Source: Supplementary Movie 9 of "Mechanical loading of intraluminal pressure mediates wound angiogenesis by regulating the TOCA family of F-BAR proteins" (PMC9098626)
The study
The authors sever blood vessels in zebrafish, film their repair, and test how mechanical forces from blood flow affect it. In larvae, single intersegmental vessels (ISVs) of the trunk are cut by laser.

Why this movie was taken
It belongs to the analysis of blood flow using injected tracers, and appears to be the uninjured reference matching Fig. 2b, an arterial ISV in a 3 days post fertilization Tg(fli1a:Myr-EGFP) larva. The movie's own caption is only its number, so the vessel type is inferred. Green is membrane-targeted EGFP in endothelial cells, outlining the vessels. Magenta is polyethylene glycol-coated fluorescent microspheres (about 0.5 µm, coated to avoid sticking to vessel walls), injected into the common cardinal vein. Left panel: merge; right panel: microspheres only. Fast confocal imaging, about 75 frames per min by the methods; the printed clock runs from 0 to about 59 s. Lateral view, anterior to the left; scale bar probably 10 µm, as in Fig. 2b. The vessels are not labelled in the frames.

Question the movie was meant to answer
Where do the microspheres appear over about one minute in an uninjured vessel and its neighbours, and how do they move?

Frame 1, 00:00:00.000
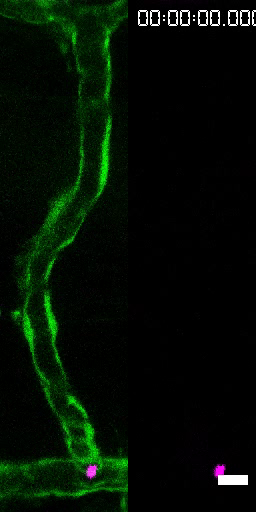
This is a trunk circulation loop in a living larva. Endothelial cells, outlined by membrane EGFP, form an intersegmental vessel that climbs between the somites from a ventral axial vessel to the dorsal longitudinal anastomotic vessel. If it is arterial, as inferred, the ventral trunk is the dorsal aorta. In zebrafish, the heartbeat normally drives blood tailward along the aorta, up arterial ISVs, through the dorsal vessel, and back down venous ISVs to the cardinal vein. The wall shear and pressure this flow creates are the forces whose effect on repair the study tests. Inert microspheres carried by the plasma will show which lumens are perfused and in which direction.

The vessel is intact and lumenized: two endothelial walls enclose a dark channel along almost its whole length, joining the dorsal vessel above and meeting the axial vessel below. Thicker stretches of wall are probably cell bodies around nuclei or overlapping cells. Bright membrane lines crossing the ventral base may be cell borders on the near or far wall, so they need not mean blockage. One microsphere signal, wider than a single 0.5 µm bead, probably from blur or clumping, lies in the axial lumen by the ISV mouth. It shows that tracer has reached this trunk; flow direction and ISV perfusion remain untested.

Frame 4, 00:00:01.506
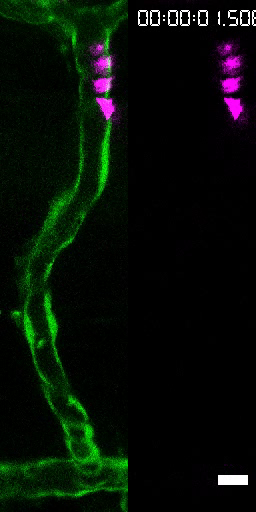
Blood plasma is now carrying tracer through the ISV itself, so this uninjured vessel is open to flow. At 0.79 s a larger microsphere signal fills the ISV mouth, with faint signal just inside its base. By 1.5 s the mouth is clear and four patches lie in the dorsal third of the ISV, near the dorsal vessel. That order fits upward arterial flow driven by pressure in the aorta. If it is the same material, it covered roughly 140 µm in about 0.7 s, around 200 µm/s. The link is not proven, because no frame shows it in the middle of the vessel and beads entering from the dorsal side could look similar.

The flat-edged, stacked patches may be several beads, or one bead or clump drawn repeatedly as it moved during the scan, so they are not a count. Nothing stayed at the mouth, which argues against sticking. The endothelial walls stay continuous, and no tracer is seen outside the vessel beyond blur at its edge.

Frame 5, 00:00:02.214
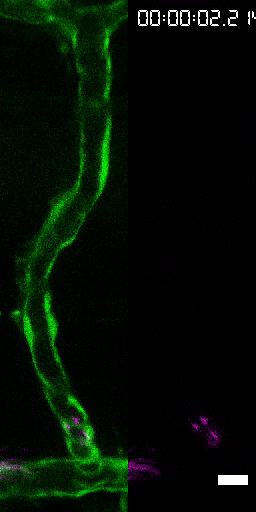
Flow has swept the dorsal ISV lumen clear in about 0.7 s: all four microsphere patches are gone and none remains on the endothelial wall, so that material was travelling in the plasma rather than sticking. If it left through the dorsal vessel, the lowest patch moved at least 30 µm, or 40 µm/s or more.

The vessel base now holds a few small, dim, oblique streaks, and an elongated signal lies in the axial vessel about 25 µm anterior to the mouth. If the axial vessel is the aorta, blood normally runs tailward there, so this anterior tracer would be upstream and could yet pass or enter the ISV. A new batch entering from below fits the arterial reading. Direction is still unproven, because the dorsal material could instead have descended to the base, as in a vein. The weaker, finer signal suggests different beads, though focus could also change its appearance.

Tracer among the membrane lines at the base supports reading them as cell borders around an open lumen, not a block.

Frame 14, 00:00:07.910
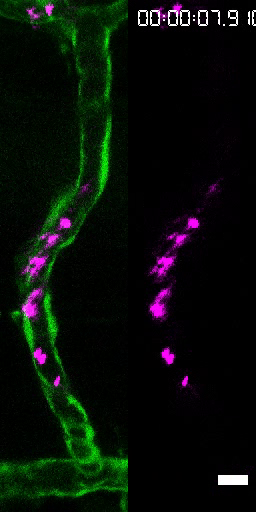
Repeated packets of microspheres are now passing through the ISV, each washed out within one or two frame intervals, as expected of unobstructed plasma flow. Tracer spans the mid-vessel bend at 2.9 s, lies ventral to it at 3.6 s and is gone by 4.4 s. Another packet lies at and just ventral to the bend at 5.1 s; at 5.8 s tracer occupies both the dorsal third and the base, and by 6.5 s the vessel is empty.

These successions disagree, one reading as descent and one as ascent, so beads were probably replaced between frames. In zebrafish embryos, blood in arterial ISVs swings from almost zero to about 1,500 µm/s (PMC6294260), fast enough for beads to cross this roughly 150 µm vessel unseen. The 3.6 s packet would need about 180 µm/s to leave dorsally or 65 µm/s ventrally, low estimates that do not settle direction. The order of tracer in the axial vessel is no better evidence, because a bead would cross the visible segment between frames.

By 7.9 s a long train fills the mid-ISV. Tracer lies in the dorsal vessel just anterior to the junction at 2.9 and 7.9 s, so this likely outflow is perfused, though a neighbouring ISV could have supplied it. The walls stay intact, with no visible leakage or lasting attachment.

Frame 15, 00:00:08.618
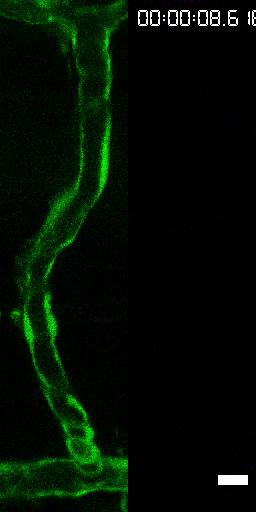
Plasma flow has emptied the whole ISV in about 0.7 s. The long train of microspheres in its middle is gone, as is the tracer in the dorsal vessel, and the axial vessel in view is also empty. No bead stayed at the bends or beside the thick wall stretches, so neither traps tracer, as expected of coated beads in an open lumen.

Dorsal exit would require the lowest bead to travel roughly 130 µm, averaging at least about 180 µm/s, close to earlier estimates. Ventral exit would need about 140 µm/s for the highest, so this clearance alone does not settle direction. At 3 dpf the heart normally beats two to three times per second, so such averages probably span more than one beat.

The empty lumen does not mean flow stopped: unlabelled plasma and blood cells are invisible here, and sparse beads probably arrive in irregular batches. The endothelial walls and lumen width look unchanged, with no sign of constriction or leakage.

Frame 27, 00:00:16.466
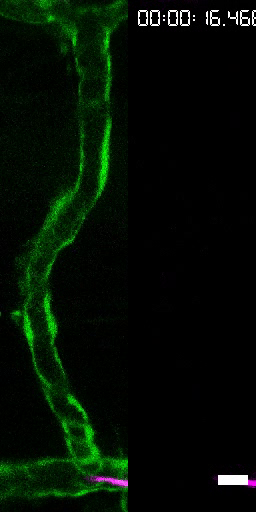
Tracer in the plasma is now sparse and reaches the axial and dorsal vessels, with only one brief visit seen in the ISV. Microspheres sit in the ISV base at 10.7 s, with fainter signal just above, and are gone by 11.5 s. Several then lie in the anterior arm of the dorsal vessel at 11.5 s, and again at 14.3 s while the ISV looks empty. The first group could have risen through this ISV in about 0.7 s, at roughly 200 µm/s or more, but the second shows that tracer can reach this arm unseen here, either between frames or from a neighbouring ISV.

Signals in the axial lumen lie anterior to the mouth at 12.2 and 13.6 s, as faint oblique streaks beside the mouth at 15.8 s, and as a long streak posterior to it at 16.5 s. That fits a small branch receiving a few beads from a larger stream. The order is not evidence of direction: even at 200 µm/s a bead would cross the visible axial segment in about a quarter second, so these are probably different beads.

The long streak probably reflects fast motion during the scan. The rounded signal at 12.2 s could be a slower bead, a clump or blur. Neither the base nor the axial wall retains tracer, and the endothelium remains intact.

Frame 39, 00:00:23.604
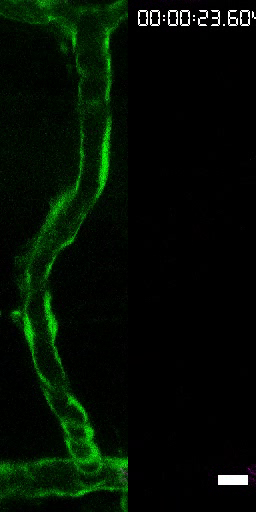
Plasma flow through both vessels continues in sparse packets. Two microsphere patches occupy the ventral third of the ISV at 18.6 s and are gone by 19.3 s; two more lie at nearly the same level at 20.8 s, one overlapping the anterior endothelial wall, and are gone by 21.5 s. The branch is therefore still perfused after several seconds in which it looked empty, and neither packet stuck, so the overlapping patch was near the wall or blurred across it. Clearing either packet needs about 170–190 µm/s dorsally but only about 45–50 µm/s ventrally, so direction stays open.

In the axial lumen, tracer lies anterior to the ISV mouth at 21.5 s, is spread from anterior to the mouth to posterior of it at 22.2 s, is anterior again at 22.9 s, and leaves only a faint trace posterior at 23.6 s. The compact signals near the dorsal wall contrast with the earlier streak deeper in the lumen. Slower flow near the wall could explain this, as could heartbeat phase; the ring-like or dim signals are probably out of focus. A side branch usually draws from the near-wall layer, but no bead is seen turning into the ISV here. The endothelium remains unchanged.

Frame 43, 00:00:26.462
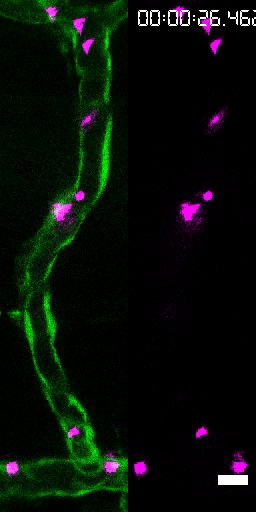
Plasma is now carrying denser tracer through the ISV in two separate packets. At 24.3 s microspheres are strung along almost its whole length, and by 25.0 s the lumen is empty. Clearing them needs at least about 170 µm/s dorsally or 210 µm/s ventrally, assuming they did not simply leave focus. Fast flow therefore no longer depends on assuming a direction.

A few signals reach the ventral third at 25.7 s. By 26.5 s tracer occupies the axial vessel, the ISV base, middle and dorsal end, and the dorsal vessel just anterior to the junction, marking the whole route as perfused at once. This fits arterial filling from below, but a batch entering dorsally remains possible.

Signals appear near the anterior wall at the mid-vessel bend at 24.3 and 26.5 s but are absent between, so beads probably pass close to this wall without sticking. The endothelium stays intact, with no visible leakage.

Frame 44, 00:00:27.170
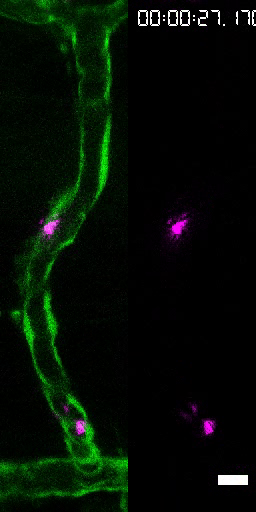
Plasma flow has cleared most of the last packet in about 0.7 s: microspheres are gone from the dorsal ISV, the dorsal vessel and the axial lumen. If those above the bend left dorsally, the lowest needed about 80 µm/s or more. Ventral exit would require about 200 µm/s from the highest.

Tracer remains at two levels, beside the anterior wall at the mid-vessel bend and in the ISV base, with a fainter patch just above the base. The bend signal lies roughly 7 µm further ventral than the previous one, and the main base signal about 3 µm further dorsal. Given how fast the rest cleared, these are probably new beads. Slow near-wall beads are possible, but their shifts would then oppose each other, so neither shows flow direction or backflow.

Repeated tracer at the bend, over broad, diffuse endothelial membrane, suggests beads pass near an obliquely viewed wall. Brief lingering cannot be excluded here. The endothelium stays unchanged.

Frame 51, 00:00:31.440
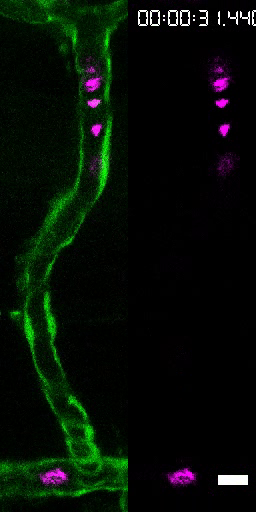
Plasma flow keeps both ends of the loop perfused, and the bend does not retain beads. Tracer at the bend and base was gone by 27.9 s; even counting the bend signal present at 26.5 s, any lingering there lasted under about 1.4 s. Clearing both needs roughly 200 µm/s dorsally or 120 µm/s ventrally.

While the ISV is empty, tracer shows in the dorsal vessel's anterior arm at 27.9 s and at its posterior edge at 28.6 s, when a streak also lies in the axial vessel. The following batches give mixed evidence on direction. A bead just above the ISV base at 30.0 s is followed by tracer in the dorsal vessel anterior to the junction at 30.7 s, matching an upward passage near 200 µm/s, although neighbouring ISVs could supply it. By 31.4 s several signals occupy the previously empty dorsal third. An arterial batch entering unseen from below would again need about 200 µm/s; descent from the dorsal vessel would need less than half that.

The signals lie midstream in this straight segment, with gaps widening ventrally. If one bead was drawn repeatedly, its speed probably changed with the heartbeat; separate beads would also fit. Tracer also occupies the axial lumen anterior to the mouth. The endothelium stays intact.

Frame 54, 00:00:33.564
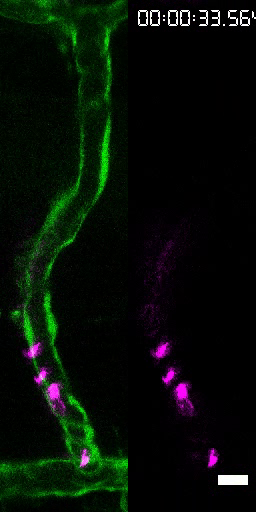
Plasma flow washes out one packet and then brings another into the ventral half of the ISV. The dorsal tracer is gone by 32.1 s, needing only about 65 µm/s to leave dorsally but about 190 µm/s ventrally. Tracer in the axial lumen near the mouth disappears by 32.9 s while the ISV stays empty, so it probably continued along the larger vessel.

By 33.6 s microspheres extend from the ISV mouth into the mid-vessel bend. As one batch, arterial filling from below would need about 115 µm/s, and descent about 200 µm/s. These differences mainly reflect where each packet was caught, near one end or the other, so direction remains unproven.

The faint, spread signal at the bend is probably out-of-focus tracer, so some "empty" moments may have hidden dim beads. Tracer overlaps the anterior wall just ventral to the bend. Inertia is negligible at these speeds, so near-wall paths or blur explain this better than beads being flung outward. The endothelial walls remain unchanged, with no visible leakage.

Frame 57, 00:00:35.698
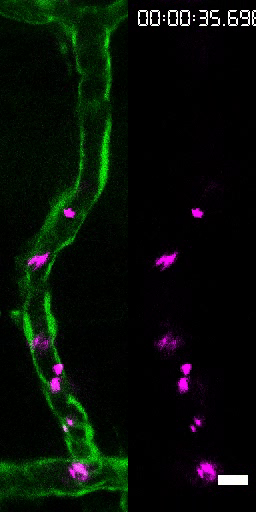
Plasma flow flushes the last packet out of the ISV and refills the vessel with another. By 34.3 s the main cluster has left the ventral half, faint tracer appears at the bend and at the anterior corner of the dorsal junction, and a bright signal lies just above the base with a dimmer one in it. Upward exit of leading beads at roughly 100–160 µm/s would fit, and the basal signals could be late arrivals or slower beads. The ISV is clear by 35.0 s, with only faint signal left at the junction corner, so nothing stuck in the branch.

At 35.7 s a new train runs from the axial lumen under the mouth, through the base, to just above the bend. Filling from below needs about 130 µm/s, whereas descent needs about 200 µm/s or more. A packet caught in the ventral half is always nearer the mouth, so this does not show direction, and frames 0.7 s apart cannot follow one bead.

The new ventral pair lies toward the posterior wall, whereas the previous packet lay toward the anterior one. Beads therefore probably take varied paths across the lumen, weakening the idea of a preferred wall site. The endothelium remains unchanged.

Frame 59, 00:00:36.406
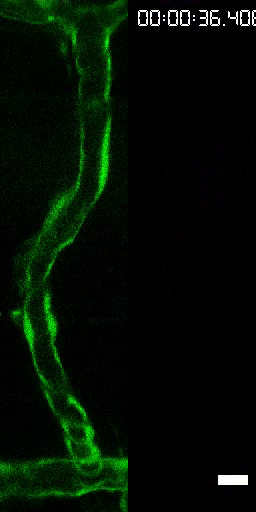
Plasma flow has flushed the entire loop in about 0.7 s: the train in the ventral half of the ISV is gone, as is the cluster in the axial lumen under its mouth, and the dorsal vessel is empty too. The pair beside the posterior wall did not stay, so neither that wall nor the membrane-crossed base holds coated beads.

Leaving dorsally, the lowest ISV bead would need about 195 µm/s; ventral exit would require about 125–140 µm/s from the highest signals. A packet in the ventral half is easier to bring in from below and also easier to clear downward, so filling and clearing together leave direction open. Either way, flow is fast.

With the tracer gone, a rounded membrane outline shows where the ISV meets the axial vessel, probably the rim of its mouth seen obliquely. The endothelium is otherwise unchanged, with no visible leaked tracer.

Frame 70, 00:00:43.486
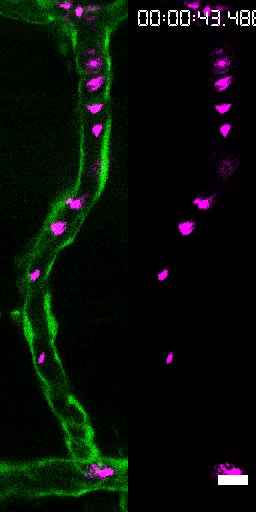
Plasma flow carries packet after packet through the loop. Two patches lie in the dorsal third at 37.1 s and are gone by 37.8 s. At 38.5 s a train runs from the axial lumen through the ventral ISV to the bend; by 39.2 s a train crosses the bend while tracer sits at the dorsal junction, and by 39.9 s the ISV is clear. At 40.7 s a pair overlaps the anterior wall at the dorsal neck; it is gone by 41.4 s, so it did not stick.

Tracer reaches the ISV base at 42.1 s. At 42.8 s a column fills the dorsal third while another signal lies within about 2 µm of the earlier basal one, either replaced or briefly slowed. By 43.5 s signals run from the axial lumen, along the ISV, into the dorsal vessel, and the base is clear. Both sequences fit arterial filling but do not prove it.

The gaps between signals at 43.5 s widen from about 7 µm dorsally to nearly 30 µm ventrally, so a few beads or clumps drawn repeatedly at pulsatile speed could produce the column, though separate beads fit too.

Tracer also straddled the axial vessel's ventral wall at changing sites at 40.7–42.1 s. Near-wall flow, blur or an underlying vein could explain this; leakage is unlikely, since none persists. The endothelium looks unchanged.

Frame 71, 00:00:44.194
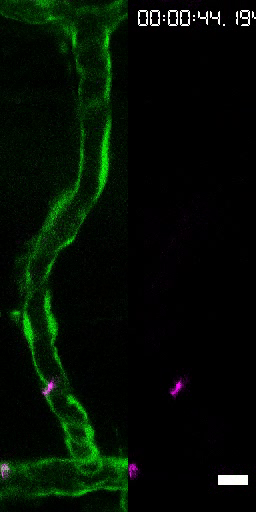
Plasma flow has washed out the long column of microspheres in about 0.7 s, emptying the dorsal vessel and nearly all of the ISV. Leaving dorsally, the lowest ISV bead would need at least about 165 µm/s; ventral exit would need roughly 200 µm/s from the highest. Both fit the earlier fast-flow estimates, so direction stays open.

One oblique streak remains in the ventral third, about 10 µm ventral to the previous lowest signal. It is probably a newly arrived bead; as the same bead it would have moved at only about 15 µm/s, so this is not evidence of backflow. In the axial vessel, tracer has left the ISV mouth and another signal lies well anterior, upstream if this is the aorta.

A faint membrane band crosses the dorsal ISV where beads lay a moment ago, so it is probably a cell border on the near or far wall, not a septum. The posterior wall is dim beside it, yet no tracer is seen outside.

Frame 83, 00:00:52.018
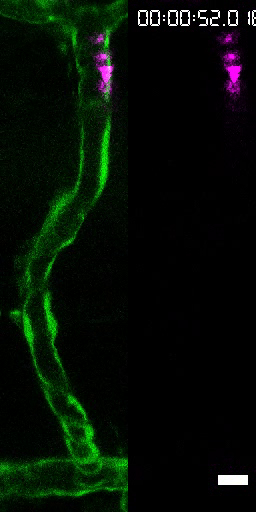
Plasma flow leaves this loop free of visible tracer at 45.6 s, then delivers several batches. The oblique streak in the ventral third was gone by 44.9 s, so it was not stuck. At 46.3 s widely spaced signals span the whole route, from the ISV mouth past the bend to the dorsal vessel's posterior arm, with gaps up to about 30 µm, the fastest-looking packet so far if a few beads were drawn repeatedly. The ISV is empty again by 47.0 s.

At 48.5 s two groups of microspheres lie in the ISV base, about 10 µm apart; 0.7 s later the base is clear and two signals lie dorsal to the bend, about 30 µm apart. Paired in order, they rose at roughly 140 and 170 µm/s, as expected of an arterial ISV. Arterial flow measured elsewhere is often faster (PMC6294260), so ventral or dorsal exit and replacement remain possible.

Tracer lies in the dorsal vessel just posterior to the junction at 46.3 and 50.6 s, whereas it often lay anterior before, so both arms are perfused and outflow may divide there. At 51.3 s bright patches just dorsal to the bend trail dim ones toward the dorsal vessel; by 52.0 s patches overlap the posterior wall of the dorsal neck, probably near-wall or blurred beads, possibly one clump drawn repeatedly. The endothelium is unchanged.

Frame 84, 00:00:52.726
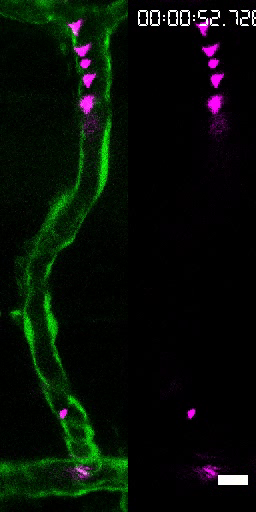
Plasma flow replaces one packet in the dorsal ISV with another and brings fresh tracer to the ventral end. The patches over the posterior wall are gone, leaving that wall clear, so they were not stuck. A sharper column now lies mainly along the anterior side. Flow in a vessel this narrow should be laminar, with little mixing across the lumen, so these are probably new beads on another path, not the old ones shifted sideways.

Arterial filling from the mouth would need about 200 µm/s to bring tracer to the top of the column, matching earlier estimates; entry from the dorsal vessel would need only about 50 µm/s, so direction stays open. The column's dorsal end bends toward the anterior arm. If flow is upward, beads on that side might feed that arm, but beads entering from it could follow the same path.

Separate tracer lies under the mouth and beside the anterior wall just above the base. The endothelium remains unchanged, without visible leakage.

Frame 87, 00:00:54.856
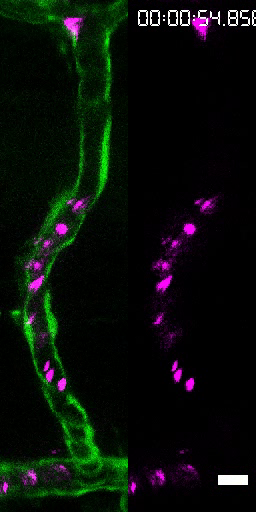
Plasma flow flushes the loop, then delivers two packets in quick succession. By 53.4 s the dorsal column and the bead above the base are gone, so the anterior-side path also retains nothing; that bead needed about 190 µm/s to leave dorsally. At 54.1 s microspheres occupy the dorsal third and the junction. By 54.9 s the dorsal third is clear, while a new train spans about 65 µm through the bend and below.

Filling the train from below needs about 130 µm/s. Descent of the earlier dim dorsal tracer is possible, but the train's many sharp signals suggest different beads. Some signals lie side by side, so this train probably contains several beads spread across the lumen, not just one drawn repeatedly.

Bright tracer occupies the anterior junction corner in both later frames, shifted between them. Slow flow there is possible, as is replacement. Faint signal just dorsal to the axial wall is probably out-of-focus tracer, though one frame cannot exclude leakage. The endothelium looks intact.

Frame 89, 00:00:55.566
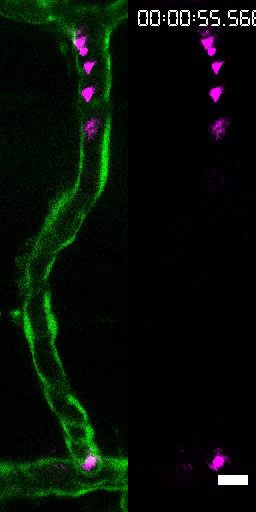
Plasma flow has emptied the train from the bend and ventral ISV while a shorter column occupies the dorsal third. If these are the same beads carried upward, the top of the train rose about 55 µm and its lowest members about 90 µm, or roughly 80–130 µm/s, as arterial flow would predict. The alternative needs two movements: ventral exit at about 130 µm/s and dorsal entry at 50 µm/s or more. The simpler upward reading is favoured but not proven.

The gaps again shrink dorsally, from about 12 to 3 µm. If flow is upward, plasma may slow in the wider dorsal lumen, though heartbeat phase or repeated drawing of one bead could also produce this pattern.

The anterior junction corner has cleared, so beads lingered there only briefly, if at all. Fresh tracer lies at the ISV mouth. Faint signal dorsal to the axial wall is weaker but not clearly gone, leaving blur likelier than leakage. The endothelium is unchanged.

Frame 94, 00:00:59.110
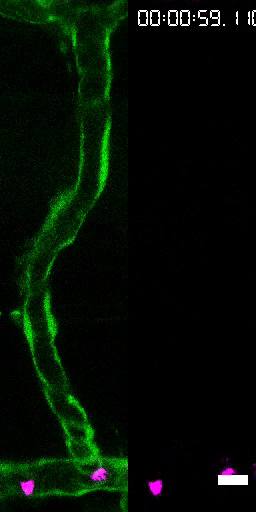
Plasma flow sweeps the ISV clear again and ends the minute with tracer only in the axial vessel. By 56.3 s the dorsal column has gone and a bright cluster sits in the dorsal vessel at the posterior side of the junction, as expected if that material flowed upward and out. Two dim signals remain in the ISV, one in the dorsal third beside the posterior wall and one ventral to the bend.

The loop is empty by 57.0 s and remains so at 57.7 s, so those dim beads did not stick either. A pair in the ventral third at 58.4 s is gone by 59.1 s, needing about 200 µm/s dorsally but only about 30 µm/s ventrally; caught near the mouth, it says nothing about direction.

The faint signal dorsal to the axial wall is still just visible at 56.3 s but gone by 57.0 s, making leakage unlikely. Tracer ventral to the axial vessel at 56.3 s probably marks an underlying vein. Over the minute the endothelium stayed intact, perfused by brief, irregular tracer packets with no lasting attachment.

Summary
In larval zebrafish, the heart normally drives plasma along the dorsal aorta, up arterial ISVs and into the dorsal vessel. Endothelial tubes carry this flow and experience its shear and pressure. This ISV stayed open for the whole minute: its width held at about 8–9 µm wall to wall, with no visible remodelling, lasting tracer attachment or tracer build-up outside. Microspheres arrived in irregular packets, seen in the ISV at 40 of 84 distinct time points, in the axial vessel at 39 and nowhere at 22. Examples are the dorsal ISV at 1.5 s, mid-vessel at 7.9 s, the whole route at 26.5, 43.5 and 46.3 s, the ventral half at 33.6 and 38.5 s and the dorsal third at 55.6 s. Most washed out within one or two frame intervals, each about 0.7 s. Some needed over 100 µm/s whichever way they left. These are rough, probably low figures, because each frame seems to draw moving beads repeatedly and arterial ISV blood elsewhere peaks near 1,500 µm/s (PMC6294260). Empty moments, as at 8.6 and 36.4 s, probably mean sparse beads, not stopped flow.

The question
Partly answered. Microspheres appear in the ISV, the axial vessel and both arms of the dorsal vessel (anterior at 2.9, 11.5 and 30.7 s; posterior at 46.3 and 50.6 s), and probably in an underlying vein. Movement is rapid and intermittent, and beads reappeared at one spot in successive frames no more often than chance. Direction is not settled by the frames: ventral tracer was followed by dorsal tracer one interval later as often as the reverse, 8 times each, so the apparent upward matches at 48.5–49.2 and 54.9–55.6 s could be replaced beads. Arterial identity rests on the study. Its Supplementary Movie 7 shows what looks like this same vessel after cutting, and the supplement says beads often enter intact arterial ISVs but rarely the cut upstream stump. There, tracer filled the aorta at all 73 distinct time points but was never seen inside the stump, so the intact ISV's frequent packets probably depend on an open outlet. Neighbouring ISVs are outside view, so their perfusion is untested.

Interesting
First, endothelial membrane lines cross the ISV base, and a rounded outline marks its mouth. They may be borders of compact cells, possibly shaping inflow; tracer passes here, so they do not block it. I am fairly sure of the pattern, unsure of its role. Junction labelling with three-dimensional imaging and local flow measurements would test this.

Second, a small bright membrane structure touches the anterior wall just ventral to the bend from 0 to 59.1 s. It lines up with another spot further anterior and a faint horizontal line posterior, probably the horizontal myoseptum. Lymphatic precursors settle there and migrate along arterial ISVs at about this age (PMC9042226), so it may be such a cell; a sprout or protrusion is possible. Its presence is clear, its identity uncertain. A lymphatic marker and hours of imaging would distinguish these.

Third, spacing between signals is strongly uneven, often shrinking dorsally (43.5 and 55.6 s) but at 51.3 s shrinking ventrally. The dorsal lumen is only about a fifth wider, so widening would slow flow modestly; heartbeat-driven speed changes in repeatedly drawn beads fit better, and arterial ISV flow is strongly pulsatile (PMC6294260). Confidence is low. Faster light-sheet imaging synchronized to the heartbeat, with single-bead tracking, would test it.

